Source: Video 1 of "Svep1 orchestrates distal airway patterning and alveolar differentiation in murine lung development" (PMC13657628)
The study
The authors compare lungs from wild-type mouse embryos and embryos lacking Svep1, in the embryo and as explants in organ culture, to ask what this protein does in the developing lung and its airways.

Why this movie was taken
It is the wild-type reference for time-lapse movies of Svep1-/- explants. A lung from an embryonic day 12.5 embryo (caption prints "Svep1+/++", taken to mean Svep1+/+) is dissected and grown on a transwell insert in DMEM/F12 medium; no added treatment is mentioned. Single panel, greyscale; no marker or stain is mentioned, and it looks like transmitted light. The methods give one image every 10 min over 48 h on a Keyence BZ-X800 microscope. The file has about 270 distinct images, so the exact span may be slightly shorter. No clock, labels or scale bar are seen in the first and last frames.

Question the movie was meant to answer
How do the shape and arrangement of the airway epithelium in a wild-type lung explant change, if at all, during culture?

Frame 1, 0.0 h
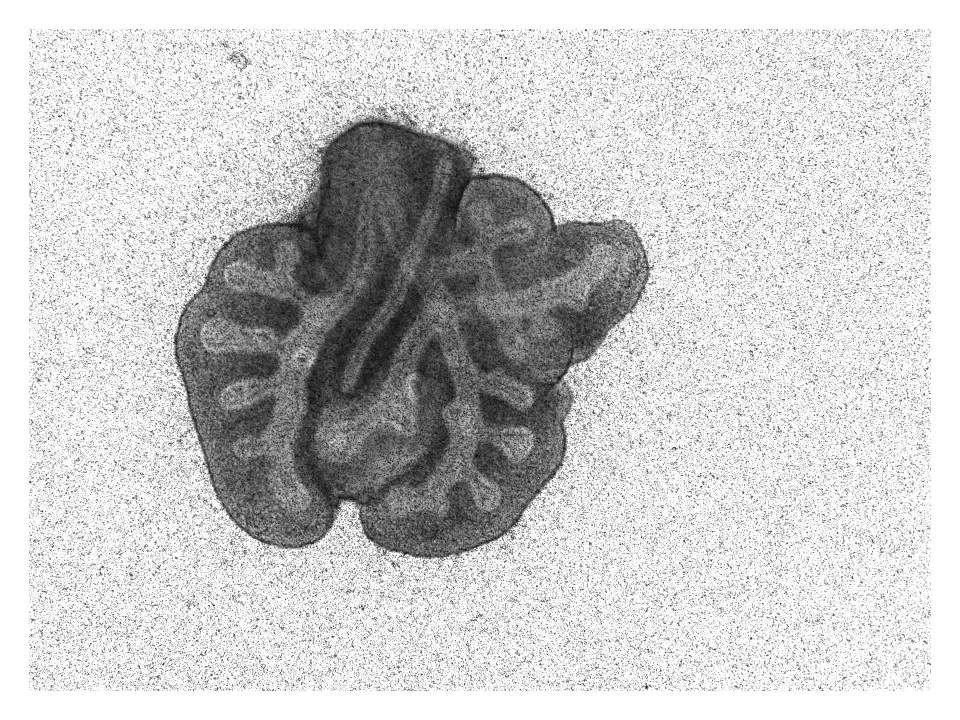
This is a wild-type embryonic lung in the phase of branching morphogenesis, when a tree of epithelial tubes grows into a coat of mesenchyme. Other work shows that distal mesenchyme secretes FGF10, which draws out the epithelial tips through FGFR2. SHH from the epithelium restrains and repositions that signal, keeping FGF10 low in clefts and along stalks. Extracellular matrix and lumen fluid pressure also help decide where tubes elongate, bud or split. Airway smooth muscle may too, but this is disputed, since lungs that cannot form it still branch normally (PMC7835514). SVEP1 belongs to this matrix environment, so this explant sets the normal course against which its loss can be judged.

The tree is already laid out: in transmitted light, the epithelium appears as paler tubes within darker mesenchyme. The single large lobe is probably the left lung, and its bronchus carries a row of lateral branches. These shorten toward the caudal end, consistent with proximal branches forming first and newer ones being added behind the advancing tip. The opposite side has several lobes, with the probable accessory lobe lying between the two sides. The straight, narrow tube ending between the lungs is probably the cut oesophagus, beside the trachea.

Many tips are rounded and slightly swollen, and mesenchyme still separates them from the smooth lobe edge, leaving room to grow. One frame cannot show whether they are advancing.

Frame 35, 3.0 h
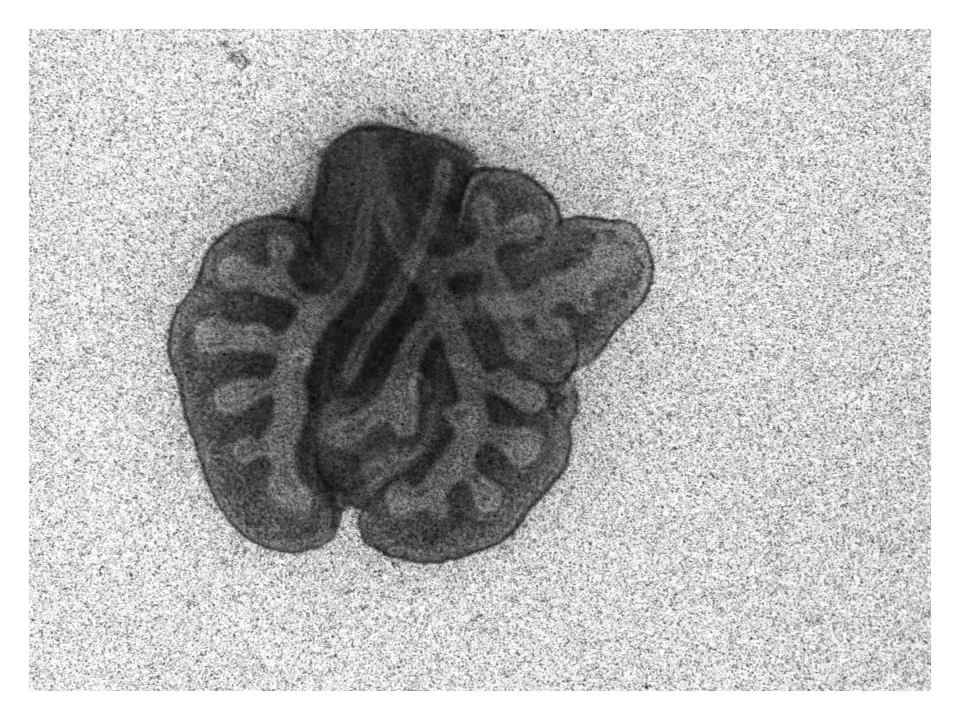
The explant is growing, and its epithelial tips are widening more than they are lengthening. In the probable left lung, the lateral tips become rounder and broader, and the lobe edge moves outward by a few percent with them, so the mesenchymal rim is largely kept. Epithelium and mesenchyme therefore seem to be expanding together, although settling of the explant onto the insert could add to the spread.

Some ends are also changing shape. Caudal tips on the multi-lobed side look blunter, the forked tubes of the cranial lobe stand out more clearly, and the neighbouring lobe's epithelium gains a scalloped border. These are probably early buds and splits, driven by local FGF10 signalling, proliferation and lumen pressure. The broad pale epithelium of the accessory lobe resolves into narrower arms separated by mesenchyme, through remodelling or flattening into focus.

The main bronchi keep their layout. The tracheal fork is now clearer, with one bronchus crossing the probable oesophagus, which supports that identification.

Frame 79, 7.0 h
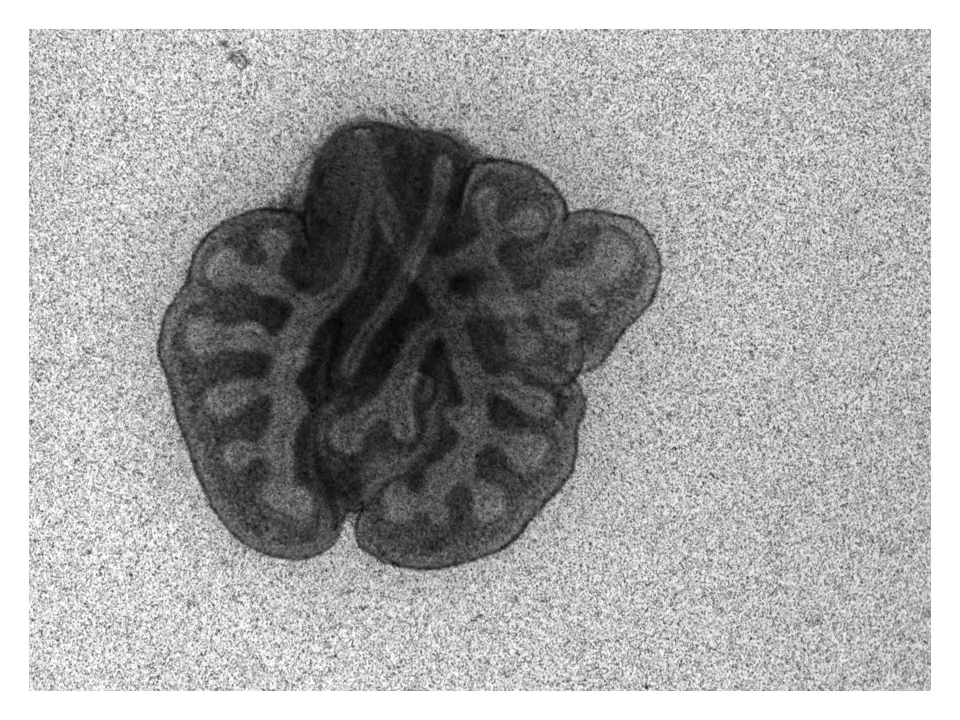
The lung keeps growing slowly and steadily, and its epithelial tips are preparing to branch more than they are elongating. The outer edges of the probable left lung and opposite lobes move out slightly further, and the lateral tips keep a rim of mesenchyme. Continued expansion after 3 h makes initial settling a less complete explanation, though flattening may still contribute.

In the left lung, the fourth lateral branch becomes a rounder knob on a clearer stalk, and the terminal tip of the bronchus broadens. In the accessory lobe, the arms separate and their ends swell. Such widening often precedes a split or new bud, probably through proliferation and lumen pressure, while matrix and smooth muscle limit expansion along the stalks.

The medial wall of the left bronchus becomes scalloped by a mesenchymal notch. This may mark early medial buds, which in mouse follow the lateral row, but overlap with the accessory lobe could mimic it. The main branch layout is unchanged.

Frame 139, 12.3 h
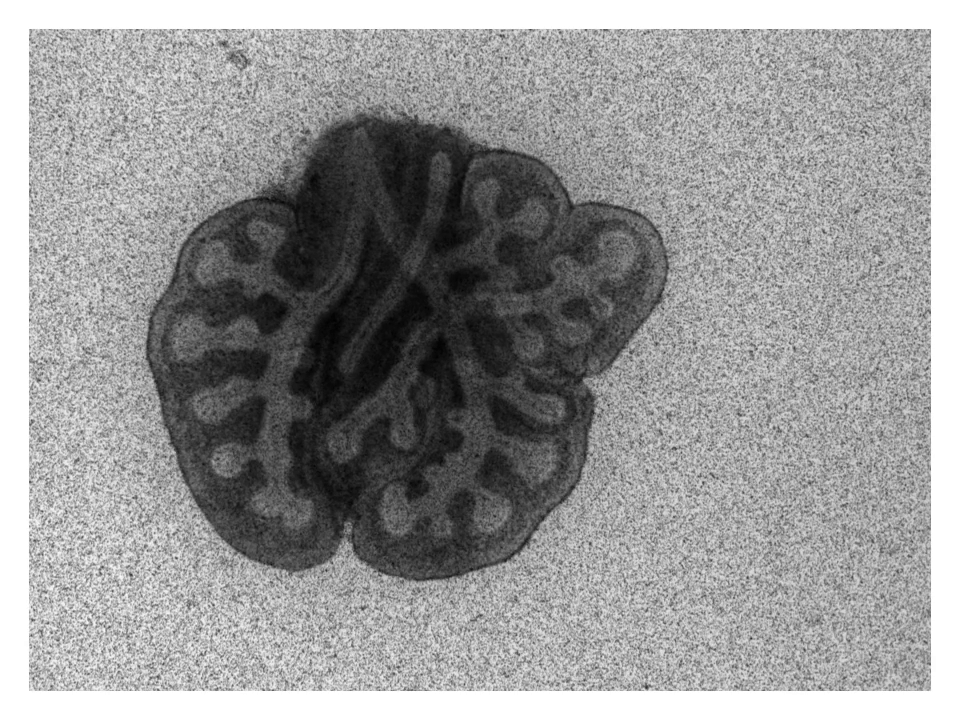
The lung has moved from widening its tips to making new branches. The broad terminal end of the left bronchus divides over several hours into a lateral bulge and a continuing caudal tip. This is probably the next lateral branch, set up as in domain branching, where buds arise in sequence behind an advancing tip.

Small bumps now line the medial wall of the left bronchus at more than one level, favouring true medial buds over overlap with the accessory lobe. The opposite caudal lobe gains similar bumps along its medial wall. The second left lateral branch carries a more distinct cranial side bud, so secondary branching is proceeding too.

In the adjoining lobe with the scalloped epithelium, the broad epithelium resolves into a stem with separate buds, though flattening may help expose them. Tips round up while stalks stay narrow, probably because FGF10-driven growth and lumen pressure act at the ends while matrix and smooth muscle restrain the stalks. The lobe edges still expand, keeping a mesenchymal rim.

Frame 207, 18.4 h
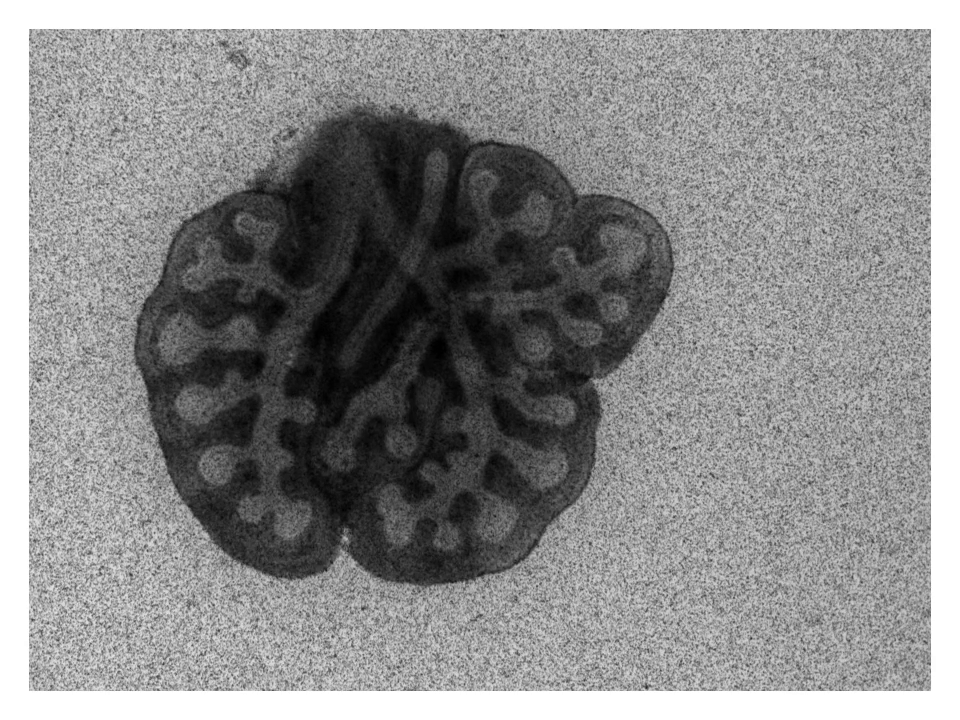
The lung is now turning bumps into true branches, and some tips are splitting. The medial buds of the left bronchus grow out steadily. The more cranial one becomes a rounded knob on a short stalk, which all but rules out overlap with the accessory lobe. At the caudal end, the lateral bulge becomes a separate knob beside the continuing tip, supporting the earlier reading of a new lateral branch. As these buds grow, the left bronchus between its third and fourth branches thins, and is now about a quarter narrower than at the start, so the stem and its tips are changing in opposite directions.

Both ends of the first left branch become two-lobed. The cranial end already had a flat top with two corners at 12 h, dents slightly by about 15 h and then rounds up at one corner. The lateral end stretches sideways and gains a shallow dent in its outer face only by about 18 h. This looks like tip bifurcation, in which growth probably continues at two corners while the tip centre is held back, perhaps by local matrix or smooth muscle. The third branch meanwhile gains a cranial side bud, as the second did earlier, so the secondary pattern is being repeated.

Medial buds of the opposite caudal lobe also lengthen, and its neighbour's buds round up. The left lobe edge now bulges over its second branch tip, suggesting that mesenchyme expands locally with the epithelium.

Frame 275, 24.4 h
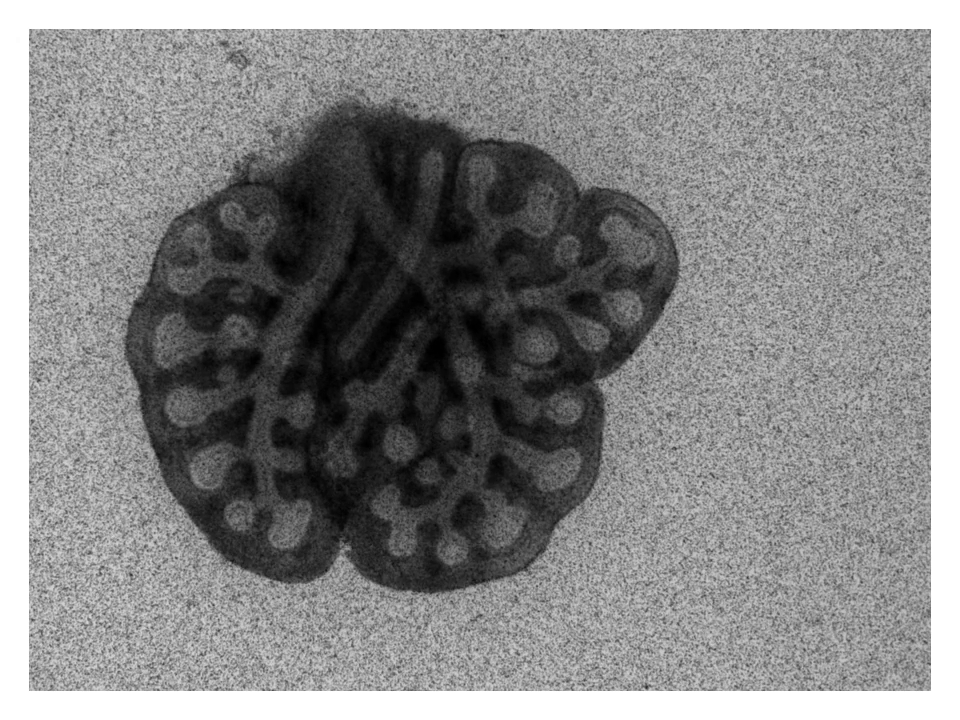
The lung is repeating its branching programme at finer scale, as tips that split earlier become separate branches while new tips broaden and flatten. In the left lung, the cranial end of the first branch changes from a two-lobed tip to a Y with two round buds, and the cleft in its lateral end deepens, which supports bifurcation. The second branch tip squares off, and the terminal tip becomes two-cornered just after its lateral knob separates, so it is probably preparing the next division.

Both medial buds lengthen, and the cranial one gains a broader end. The accessory lobe's long arm also gains a side knob, and its end becomes lobulated.

Several side buds, including those on the second and third left branches and in the opposite caudal lobe, now look like round discs with faint or hidden stalks. They are probably growing toward or away from the viewer, so the tree is filling depth too. The lobe edges still expand slowly, keeping mesenchyme around the tips.

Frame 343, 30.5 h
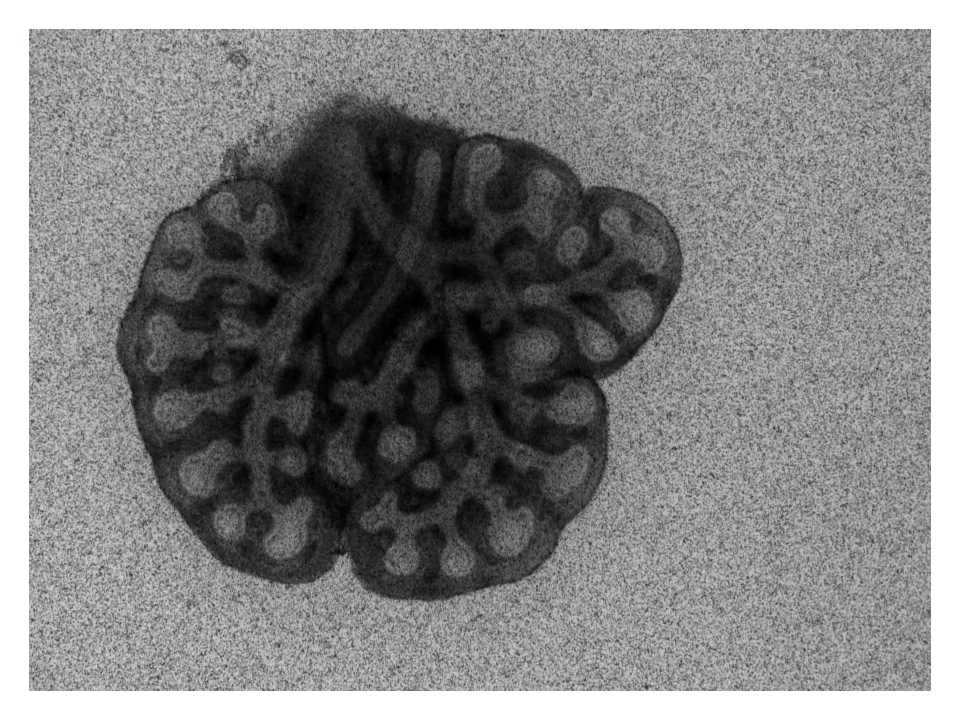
The lung is now splitting many tips in parallel, so the earlier flattening and cornering of tips does look like preparation for division. The squared tip of the second left branch slowly develops a central cleft and becomes two-lobed by about 30 h. The terminal tip spreads into a clear medial corner and a caudal knob, and the fourth branch tip broadens and becomes uneven. The third branch tip stays a round knob, so neighbouring tips divide on their own local schedules.

The same change occurs on the opposite side. One lobe's broad end separates into two buds, and broad tips of the caudal lobe become lobed. The left cranial medial bud flattens into a wide end, while the caudal one rounds into a knob.

The clefts probably form where matrix, smooth muscle or reduced FGF10 signalling holds the tip centre back. The lobe edge follows the second branch outward, keeping its mesenchymal rim, but the rim thins over an enlarging bud in the opposite caudal lobe, where epithelium may be outpacing mesenchyme.

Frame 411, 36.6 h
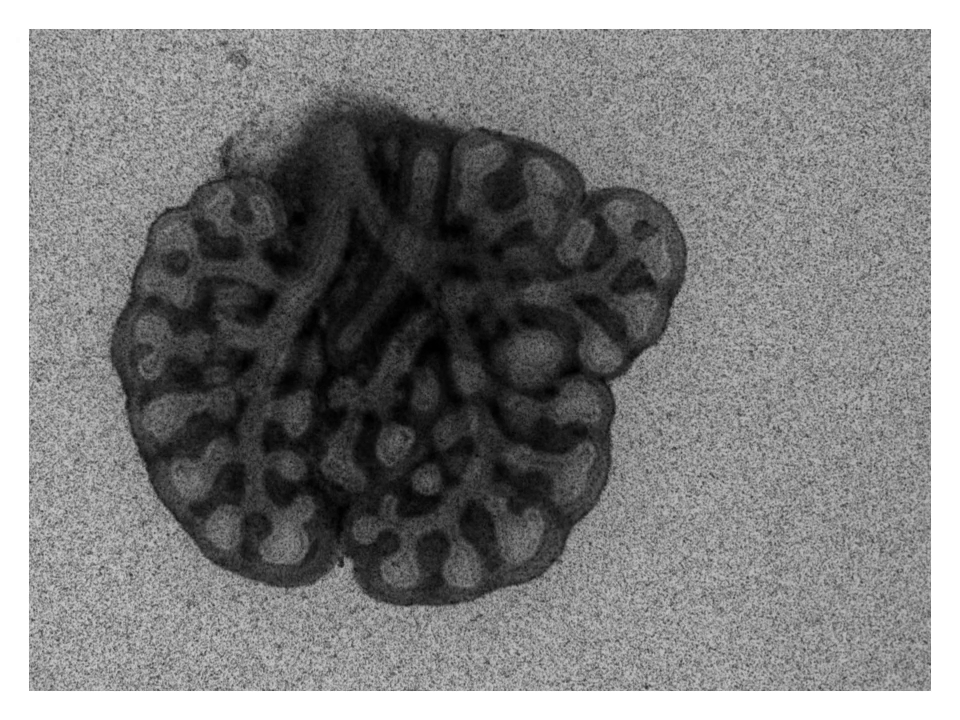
The lung is resolving earlier clefts into paired buds while the tips that lagged begin to broaden. The second left branch completes its fork, as the cleft deepens steadily and two rounded lobes separate, so the earlier squaring did precede bifurcation. The third branch's round knob widens and becomes blunter, supporting the idea that each tip follows its own local schedule. The medial corner of the terminal tip grows into a small knob on a neck, while the caudal part stays broad. This unequal outcome looks more like side budding than an even split.

In the opposite caudal lobe, the small, uneven medial branch becomes a round knob with a thin bud beside it, and lateral tips flatten along the lobe edge. Their thin mesenchymal rim may leave them close to the FGF10 source but little room to elongate, probably favouring sideways spread. The lobe edges still creep outward and the main bronchi keep their layout, so growth remains concentrated at the tips.

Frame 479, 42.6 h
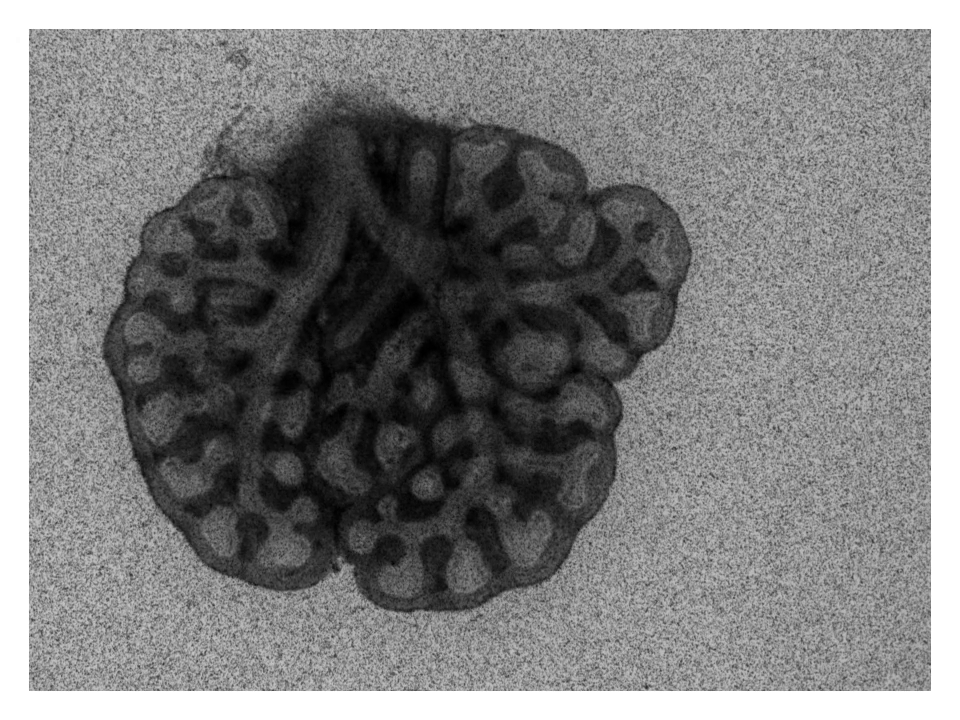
The lung is starting another round of division, and branches that were themselves made by splitting are now dividing in turn. On the first left branch, both lobes of the cranial fork broaden and gain corners, and the caudal lobe of the lateral fork draws out a finger, separated from its outer part by a new wedge of mesenchyme. The third tip, which lagged earlier, becomes broader and more angular, and the fourth spreads into a wide, uneven end beside its side bud. Both changes resemble the squaring that came before the second branch's fork, but neither tip has split yet. The second fork keeps its two rounded lobes, so that division is stable.

The terminal tip's medial knob rounds up on its neck while the caudal part flattens along the lobe edge, reinforcing the reading of side budding. In the opposite cranial lobe, broad tips gain corners and shallow indentations, and caudal-lobe tips widen against the edge, one with the first slight dent in its outer face. The accessory lobe's long arm swells into a broad, lobulated end.

This gradual widening probably reflects continued proliferation and lumen pressure under a thin mesenchymal rim that favours sideways spread. The lobe edges still creep outward, slightly scalloped over the tips, and the main bronchi barely change.

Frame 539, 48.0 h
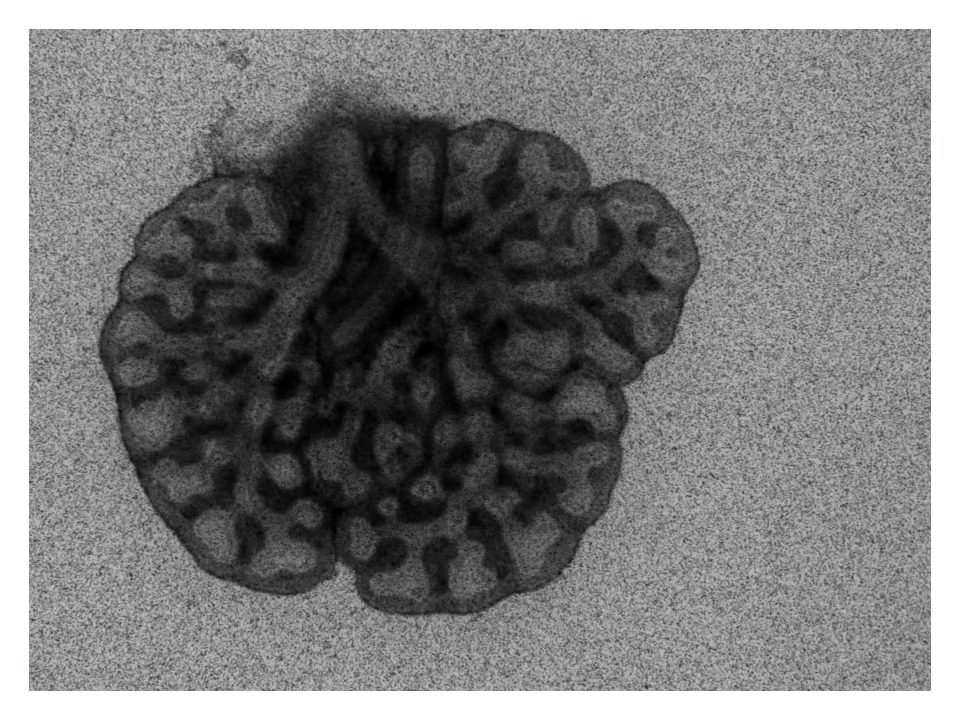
The lung is still branching at the end of culture, and several tips that had broadened now split. In the opposite caudal lobe, the tip lying along the edge deepens its dent into a clear cleft and becomes a two-lobed, mushroom-shaped end. The outer tip of the cranial lobe forks, one arm rounding into a bud, and an outer tip of the middle lobe curls into two lobes around a core of mesenchyme. A large round bud in that lobe dents on its cranial face and becomes two-lobed. These matching changes in separate lobes support the reading of broadening as preparation for division.

The flattened end of the left bronchus is at an earlier step. A shallow dent appears in its outer face from about 46 h, while the medial knob stays round on its neck, so one tip has budded sideways and then begun what looks like a split. The third branch tip swells into a broad, blunt end against the lobe edge but has not cleft, and the fourth gains clearer corners. The thin medial bud of the opposite caudal lobe rounds into a small disc with a fading stalk, probably growing through depth.

The edges still creep outward, but the explant's outline now gains area at about half its early rate, so growth has slowed while branching goes on. Over 48 h, this wild-type lung kept its main bronchi while repeated budding and splitting multiplied its tips. That gives the reference for Svep1 loss, although the movie cannot show SVEP1's role directly.

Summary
This embryonic lung enlarges its airway tree by branching at the epithelial tips while mesenchyme grows around them. From other work, mesenchymal FGF10 drives tip growth, SHH from the epithelium restrains it, and matrix and lumen pressure shape the result; the part played by airway smooth muscle is disputed (PMC7835514). At 0 h the left bronchus carried a simple row of lateral branches. Tips widened over the first 7 h, and by 12 h buds lined the medial wall of the left bronchus and its broad end was dividing. By 18-24 h these had become stalked medial buds and a new lateral branch, while the first left branch bifurcated and the bronchus between its third and fourth branches narrowed by about a third. From 24 to 37 h the second left tip squared off, cleft and separated into two lobes, as tips in other lobes divided too. From 37 to 48 h the first branch's daughters divided again, the left terminal end flattened beside its medial knob and began to dent, and broad tips in the cranial, middle and caudal lobes of the opposite side forked. The explant became about a quarter wider and about 60% larger in outline, with growth slowing to about half its early rate. The layout of the main bronchi persisted, and the mesenchymal rim thinned over several tips.

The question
The airway epithelium changes markedly: a sparse tree of long tubes becomes a crowded tree of short, lobed branches, while the order of the main bronchi is retained. New buds arise from the bronchus wall (clear between 7 and 24.4 h), and existing tips split (the second left branch, 24.4 to 36.6 h; an edge tip of the opposite caudal lobe, 42.6 to 48 h). By 48 h, many broad tips press close to the lobe edges, which are slightly scalloped. The movie answers the question clearly for the change in shape and arrangement. It answers only partly for branch number and three-dimensional pattern, because it shows one unlabelled explant in projection, where flattening and overlap hide some branches. SVEP1's role needs the mutant comparison.

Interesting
1. One epithelial bud in a middle lobe of the multi-lobed side stays round and widens by about half between 15 and 37 h, while its neighbours split. Only from about 42 h does its cranial face dent, making it two-lobed by 48 h. It therefore looks like a late division rather than a failure to divide. It could be delayed by trapped fluid or weak local restraint, or be a tip growing toward the viewer whose early shape is hidden. Confidence is high for the late dent, low for the cause. Optical sectioning with E-cadherin and smooth-muscle staining, or draining the lumen, would test this.

2. The intrapulmonary left bronchus becomes about a third narrower by 24.4 h and then stays near that width, while the trachea and proximal left bronchus appear wider by 36.6 h. Smooth muscle may constrain the stem while fluid distends the proximal airway. However, lungs lacking airway smooth muscle had narrower branches, not wider ones (PMC7835514), so the stem may instead thin as epithelium moves into its branches. Confidence is moderate for the narrowing, low for the cause, because flattening or refocusing could contribute. Lumen diameters in three dimensions, with and without blocking contraction, would test it.

3. Neighbouring left tips divide out of step: the second has forked by 36.6 h, while the third is still broad and uncleft at 48 h. In the right cranial lobe in the embryo, timing also varies locally as buds fill the available mesenchyme (PMC3402475), so local FGF10, matrix or rim thickness may set the schedule. Confidence is high for the asynchrony, low for the cause. Live FGF10 and smooth-muscle reporters across several explants could test it.

